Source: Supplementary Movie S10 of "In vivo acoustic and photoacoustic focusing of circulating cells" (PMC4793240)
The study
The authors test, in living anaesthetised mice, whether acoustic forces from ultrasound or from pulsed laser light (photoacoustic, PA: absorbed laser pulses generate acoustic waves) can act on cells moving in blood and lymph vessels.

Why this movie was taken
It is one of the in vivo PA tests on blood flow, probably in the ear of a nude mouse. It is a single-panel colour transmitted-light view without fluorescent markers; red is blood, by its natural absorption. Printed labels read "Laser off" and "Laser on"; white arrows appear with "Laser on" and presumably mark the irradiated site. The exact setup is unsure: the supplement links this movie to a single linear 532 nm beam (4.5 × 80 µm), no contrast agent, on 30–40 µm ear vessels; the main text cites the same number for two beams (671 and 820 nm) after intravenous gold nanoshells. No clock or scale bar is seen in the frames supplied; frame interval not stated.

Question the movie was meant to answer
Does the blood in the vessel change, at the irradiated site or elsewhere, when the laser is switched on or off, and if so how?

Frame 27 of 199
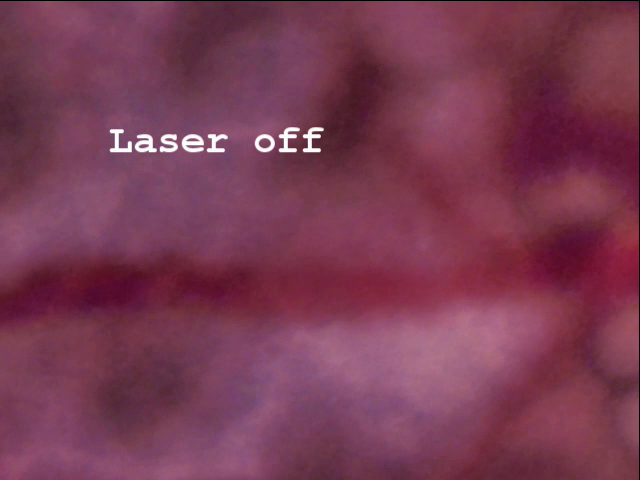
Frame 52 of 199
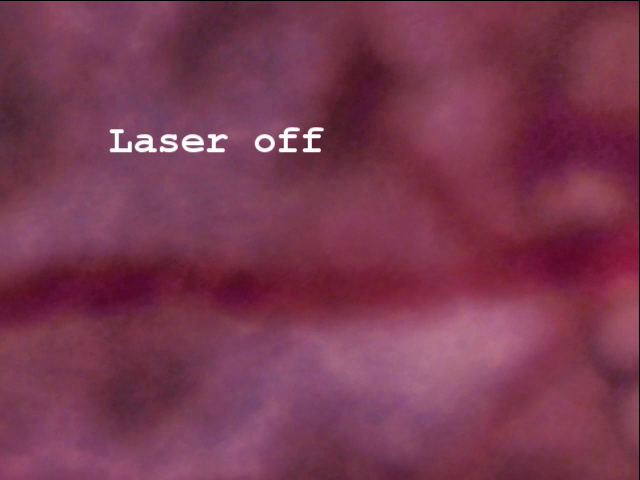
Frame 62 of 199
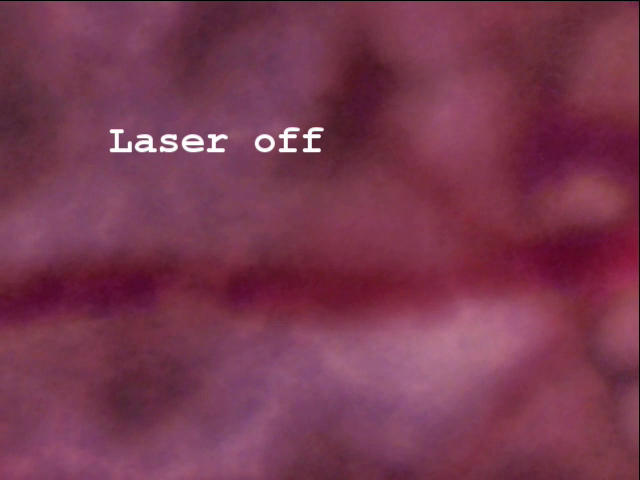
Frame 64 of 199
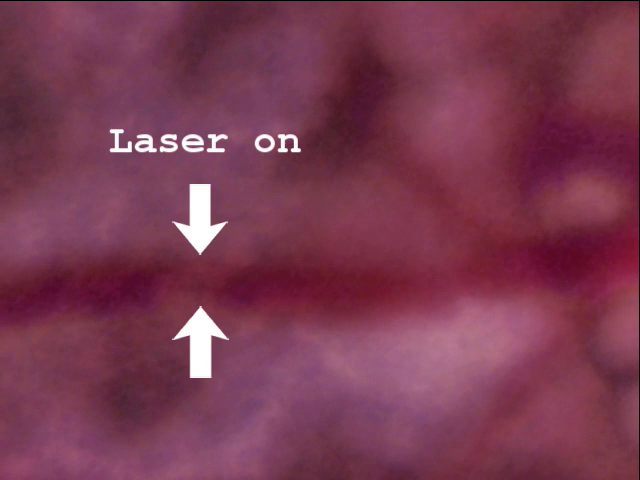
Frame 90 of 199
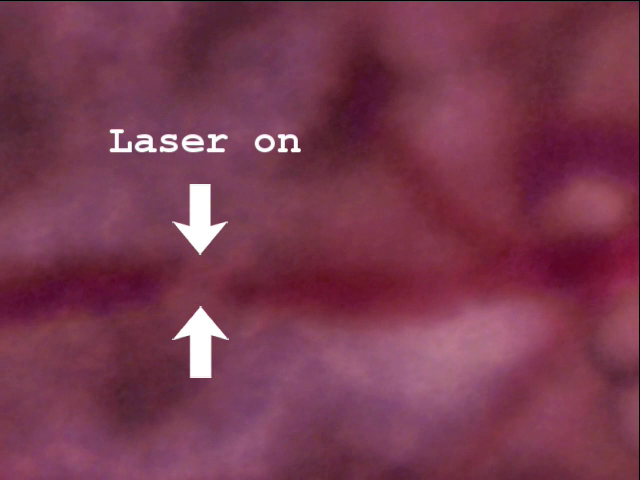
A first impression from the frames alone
A packet of red cells pinches off and the gap opens behind it before the laser label. Seen: up to about frame 34 dense blood runs from the far segment through the future gap site. By about frames 46-52 a paler notch separates its leading part from the far segment. From frame 58 the notch clears quickly. The label changes at frame 64 with no change of pace, and the arrows then bracket the gap already present. Inference: the gap looks like a break in the red-cell supply at a fixed point, with the last cells moving on toward the junction. Earlier irradiation, a late label, a contractile or narrowed spot, or aiming at an existing pale site could each explain the order. This matters because the movie is offered as laser-induced blood stopping.

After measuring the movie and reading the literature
Blood gap opens before the "Laser on" label
In one film offered as laser-stopped blood flow in a mouse ear, the gap in the blood starts opening about 8 to 12 frames before the words "Laser on" appear, and nearby tissue starts shifting earlier still, so the printed label probably does not mark when the disturbance began.

What is missing comes first: there is no pulse log, sham exposure or unedited recording, so when the laser really started cannot be tested, and the other laser film does not repeat the gap order. The claim is about one film.

In that film a mouse-ear vessel develops a pale break in its red-cell column. The break starts at frames 52-56 in four neighbouring stretches (bootstrap 50-58), while "Laser on" appears at 64; about a quarter to a third of the change is done by frame 63, with no faster pace at the label. The early brightening, 7.6 grey levels, is matched by none of 235 tissue patches and none of 15 other vessel patches. The clearing then reaches points to the right at frames 66 and about 78 while the left edge moves little, as if cells beyond a local block moved on. A faint notch already lay near the site at frames 10-28. The blood column at the left of the gap narrows from below before the label, and blood thickens upstream.

Tissue nearby is still until about frame 25, then shifts in five of five regions from frames 31-40. In the second laser film, S9, two of two regions shift before the label. In two ultrasound films none of five does so; they move only at or after the label. Against this, the main clearing in S9 follows its label: only 9%, 16% and -20% was complete beforehand. Its vessel brightness fluctuates earlier, but one of three tissue patches also drifts. Motion in the first film does not converge on the arrows, and no light step marks the laser.

The likeliest reading is that a disturbance, probably laser exposure or alignment, began before the label was added: about 50%. Spontaneous constriction (22%) and mechanical disturbance (20%) remain serious. The mechanism is untested.

The paper reports blood stopping and ascribes it to acoustic force, showing before and after stills and beam images, not timing. Its text and supplement disagree on which film is which. Constriction after laser exposure is known. What remains is a caution: this film cannot by itself show that the switch marked by its label caused the break. A contribution from tissue contraction or vessel narrowing is possible (20%) but not shown.

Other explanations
1. Spontaneous constriction or a cell-poor stretch, with the arrows placed on it afterwards: about 22%. For: notch near x150-165 from f10; arrows bracket an existing gap; S9 does not repeat the gap order. Against: tissue shift starts first; the gap stays to f199.
2. Mechanical disturbance (pressure on the ear, animal or stage movement): about 20%. For: five regions move from f31-40 by several px; tissue also moves in S9 before its label. Against: directions differ, so not rigid drift; S9 left displacement mostly reverses after laser off.
3. Splice or encoding fault: about 3%. For: repeated frames, and the sharpest step falls at f58, beside a small encoding irregularity at f59. Against: background differences are smooth there.
4. Focus or brightness drift: about 5%. For: tissue match falls (0.98 to 0.6-0.9). Against: none of 235 placebo patches brightens like the gap.
5. The laser acted only from f64 as labelled: excluded as the cause of gap onset, not of its later growth.

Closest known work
Nearest, opened: PMC4793240 (source). Same: a blood gap under laser irradiation. Left as new: only the order in one film (gap before label) and tissue shift before label in two. PMC9120470 (opened by keyword): laser coagulation of 500-1000 um CAM vessels, with constriction noted as a known response; same kind of flow stoppage, different vessel size and wavelength, no label question. PMC5225605 (opened by keyword): 532 nm pulses with ultrasound shrink vessels; laser alone was its control and no vessel disruption occurred in laser-only or ultrasound-only groups. Seen only as search abstracts: PMC6971292 (precapillary sphincters), PMC11406265 (focal laser injury and upstream constriction in brain). No search result described this order; the searches were limited.

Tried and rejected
Against my reading: S9 main clearing follows its label (9%, 16%, -20% before it); S10 displacement does not converge on the gap (mean inward component within 220 px: -0.05, -0.45, -1.85, 0.07 px); no laser-onset step in colour near the gap (one small step at f3 and the label itself); S9 tissue patch 2 also leaves its baseline in 69% of pre-label samples, by at most 2.5 grey levels. Uninformative: texture correlation for flow direction gave zero lag in vessel and tissue alike. Failed: first displacement script; S9 top-right tracking after f333 (match about 0.5). Ultrasound tissue motion: S8 up to 2.5 px and S7 up to 28 px after their labels, so tissue motion as such is not special to lasers. Fig. 5a as rotated S10 rejected by eye. Eight literature searches gave no direct match.

